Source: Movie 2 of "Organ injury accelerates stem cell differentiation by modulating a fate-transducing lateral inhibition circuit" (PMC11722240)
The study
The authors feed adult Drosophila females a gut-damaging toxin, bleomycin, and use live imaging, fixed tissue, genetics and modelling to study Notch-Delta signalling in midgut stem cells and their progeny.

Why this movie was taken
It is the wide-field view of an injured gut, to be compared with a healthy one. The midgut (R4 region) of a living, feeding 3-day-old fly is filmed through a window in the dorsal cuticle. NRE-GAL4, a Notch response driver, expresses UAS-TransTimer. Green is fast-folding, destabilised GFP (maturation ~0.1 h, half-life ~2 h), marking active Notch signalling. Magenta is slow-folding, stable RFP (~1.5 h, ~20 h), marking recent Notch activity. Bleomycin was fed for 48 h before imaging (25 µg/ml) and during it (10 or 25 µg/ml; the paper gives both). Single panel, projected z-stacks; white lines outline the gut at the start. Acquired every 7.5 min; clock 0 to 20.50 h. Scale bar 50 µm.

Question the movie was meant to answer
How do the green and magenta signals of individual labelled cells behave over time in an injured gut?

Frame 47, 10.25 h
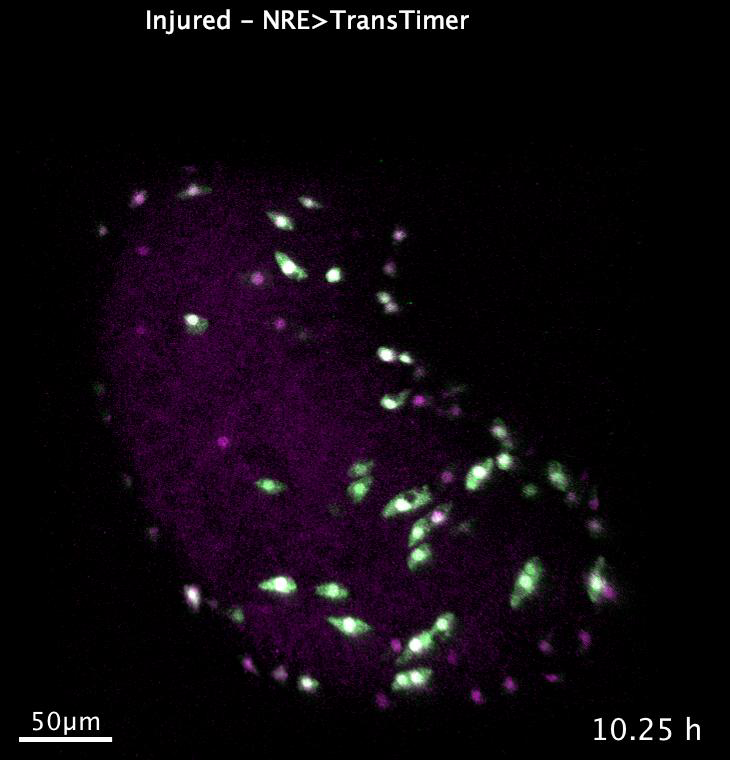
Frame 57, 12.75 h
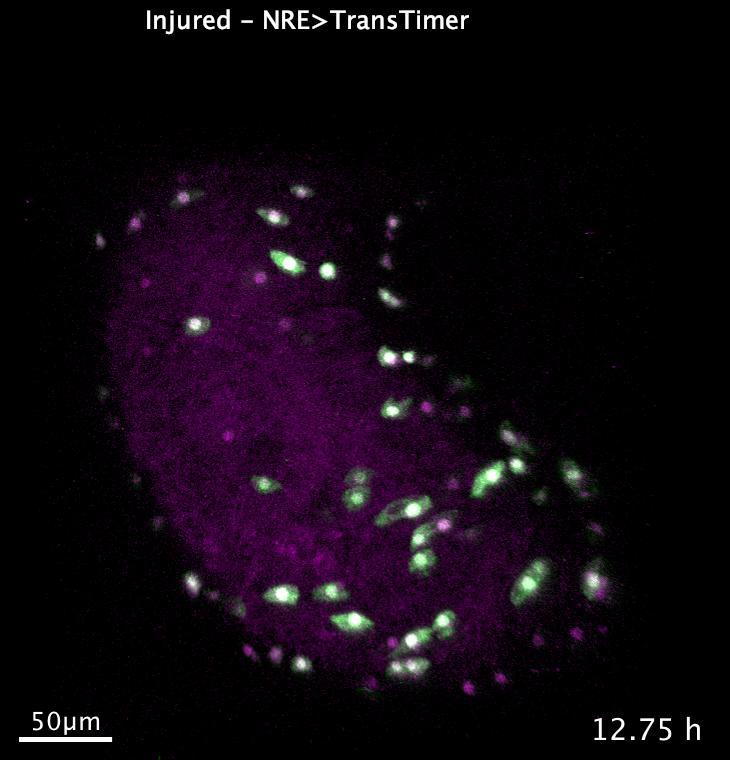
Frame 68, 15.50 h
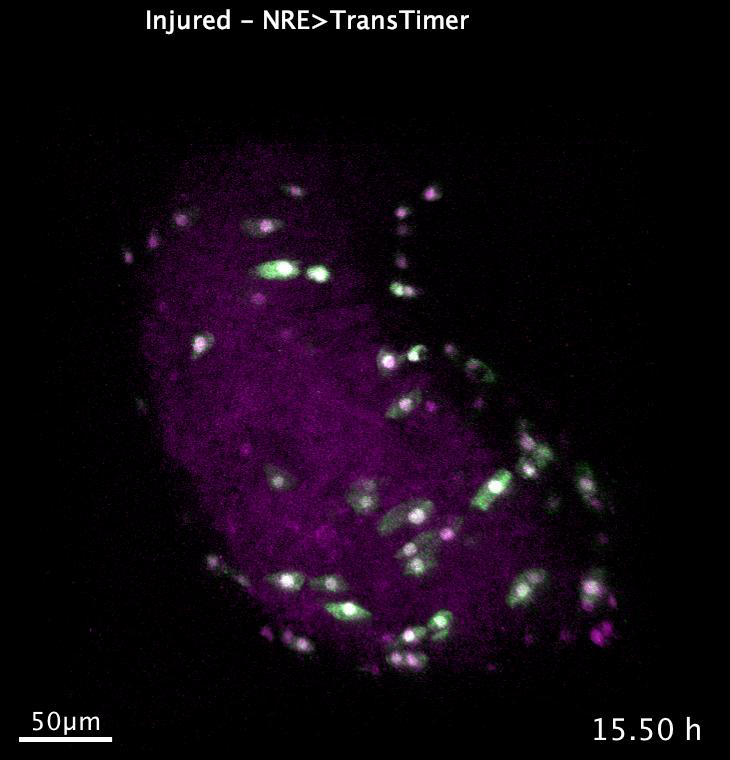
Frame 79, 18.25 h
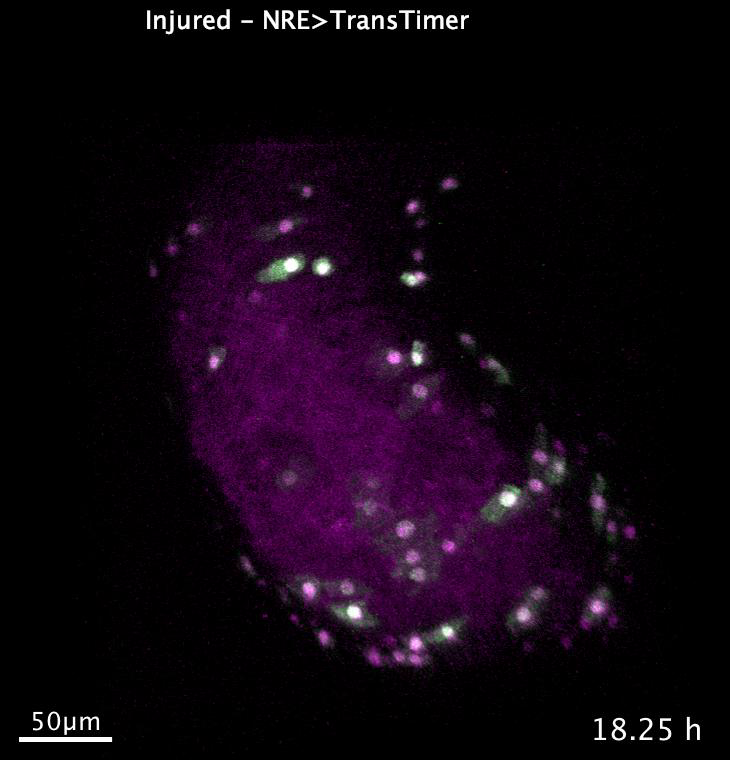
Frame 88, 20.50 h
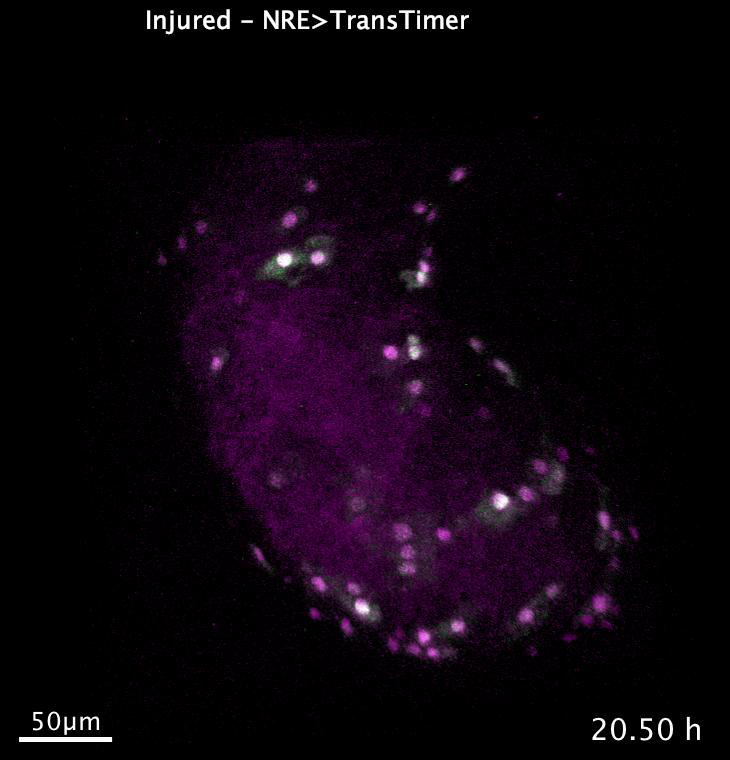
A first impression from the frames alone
Three neighbouring cells flatten together in about half an hour. Frames: at 16.75 h the tapered cell is still a pointed spindle. By 17.25 h it and two neighbours are broad, ragged-edged areas of faint GFP that meet edge to edge around round cores, and they stay that way. Gradual growth alone would not be expected to change three cells at once. Inference: a shared trigger is possible, such as loss of an overlying enterocyte, joint integration or a mechanical release. Tissue tilt, or damaged cells leaking cytoplasmic GFP while keeping nuclear RFP, are real alternatives.

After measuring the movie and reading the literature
Neighbouring gut precursor cells flatten at different times
In one injured fly gut, at least six of fourteen followed Notch-reporter cells changed from compact or pointed shapes into broad faint ones late in the movie, mostly one after another over about two hours and not as one sudden three-cell event.

No z-slices, membrane or death marker and no second injured gut are available, so cell identity, health and epithelial integration remain untested.

What is seen is a real change of shape. Late in this gut, 5 of 14 followed reporter cells enlarged their green footprint by more than 1.3-fold, and a sixth, the tapered cell, changed from spindle to broad. The claim that three changed together in half an hour does not hold as stated. One cell below the tapered cell reached half its enlargement at 14.75 h, two others at 15.75 h, and two at 17.0 h, and the ragged outline of the lower pair is plain by 16.25 h. The tapered cell filled its empty side between 16.75 and 17.5 h. The cluster's joint footprint rose from about 1080 um2 at 13.5 h to 1545 at 18.25 h, only 6.5% of it in the suspicious frame step. Some concurrence near 17.0 h remains: three of six changes fall there, though shifting boundaries between touching cells inflate it.

Simple artefacts fit poorly: no duplicated frames or scaling jump there, steady nuclear spacing, small local stretch, smoothly falling green. Rotation of a single cell cannot be ruled out.

The authors' close-up of Cell 4, from this same gut, shows an isolated spindle sending out two lobes and filling the gap by 16.75 h. Figure 4i outlines that enlargement without the text I read discussing it. The four healthy movies show no such sheet.

The likeliest account, about 58%, is ordinary enteroblast maturation on individual clocks. Known biology fits: enteroblasts are mesenchymal-like and become epithelial by individual decisions, and cluster-mates can differentiate hours apart. Of seven cells whose core green fell by more than half, five enlarged; of the other seven, none did. Against this, one strongly dimmed cell did not enlarge, integrated green gives a much weaker link, and thinning may itself dim the core.

The serious rival, about 27%, is declining tissue health. The same laboratory lists widespread flattening of progenitors and wholesale dimming as reasons to stop analysing a movie. Three bright, compact neighbours argue against wholesale decline, and the authors say they screened movies, but the lateness keeps this open. A shared trigger is unnecessary, though not excluded.

This is a new example of a known kind, chiefly useful as a caution for reading late frames.

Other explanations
1. Declining gut health or imaging stress, about 27%. FOR: the same lab's methods list 'widespread flattening and spreading of progenitor cells' and 'wholesale dimming' as compromised viability, and its sessions were typically 12-16 h; spreading here begins about 14.75 h and total green falls. AGAINST: E, V and S stay bright (core x0.91-0.96); green peaks vary from 9.5 h or earlier to 14 h; healthy Movie 1 at 17-20.5 h has 0 broad faint components over 900 px versus 10 here (merged components, only 4-6 in Movie 1); authors say movies were screened. A death dye would decide.
2. Shared local trigger or loss of an overlying enterocyte, about 8%. FOR: 3 of 6 changes cluster near 17.0 h and the cells are neighbours. AGAINST: B, U2 and C precede by 1.25-2.25 h; isolated C does the same. Unlabelled cells are invisible.
3. Tilt, focus or registration, about 5%. AGAINST: T-A 33 to 31, A-B 15 to 19, A-D 38 to 37 px over frames 73-76; local stretch +2.6%/-3.7% over frames 73-75. FOR: fit residual grows to 4.6 px over frames 73-77 and 6.3 px over 70-79, so cells do rearrange; rotation of a single cell is possible.
4. Rupture with leaked green, about 2%. AGAINST: bounded footprints for hours, no step loss of green.

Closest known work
Nearest: PMC4862424 (opened by passages): enteroblasts are mesenchymal with long protrusions; terminal differentiation is a mesenchymal-to-epithelial transition and an individual decision. Same kind of shape change; what is left as new is only its time course in a few live cells. PMC6277200 (opened by passages; same lab and window method): late enteroblasts have larger nuclei, and widespread progenitor flattening is a viability warning; same appearance, different meaning. PMC8546075 (opened by passages): two enteroblasts in one cluster become enterocytes at different times (by 14 h; from 23 to 36 h); same non-synchrony, coarser sampling, aged hyperplastic gut. PMC9545526 (opened by passages): enteroblast integration with a pre-assembled apical compartment, about 24 h to pre-enterocyte; no rapid spreading in the passages read. Other hits seen as openings only.

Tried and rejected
Watershed areas of T and U2 after 16.5 h (leak across contacts), replaced by union, sector and nearest-nucleus disc measures, each with boundary bias. Line width across T (contaminated). Component counts as per-cell sizes (merged; used only as presence or absence). Duplicate frames, scaling jumps and threshold effects as causes. The first reader's decisive z-slice test could not be run.

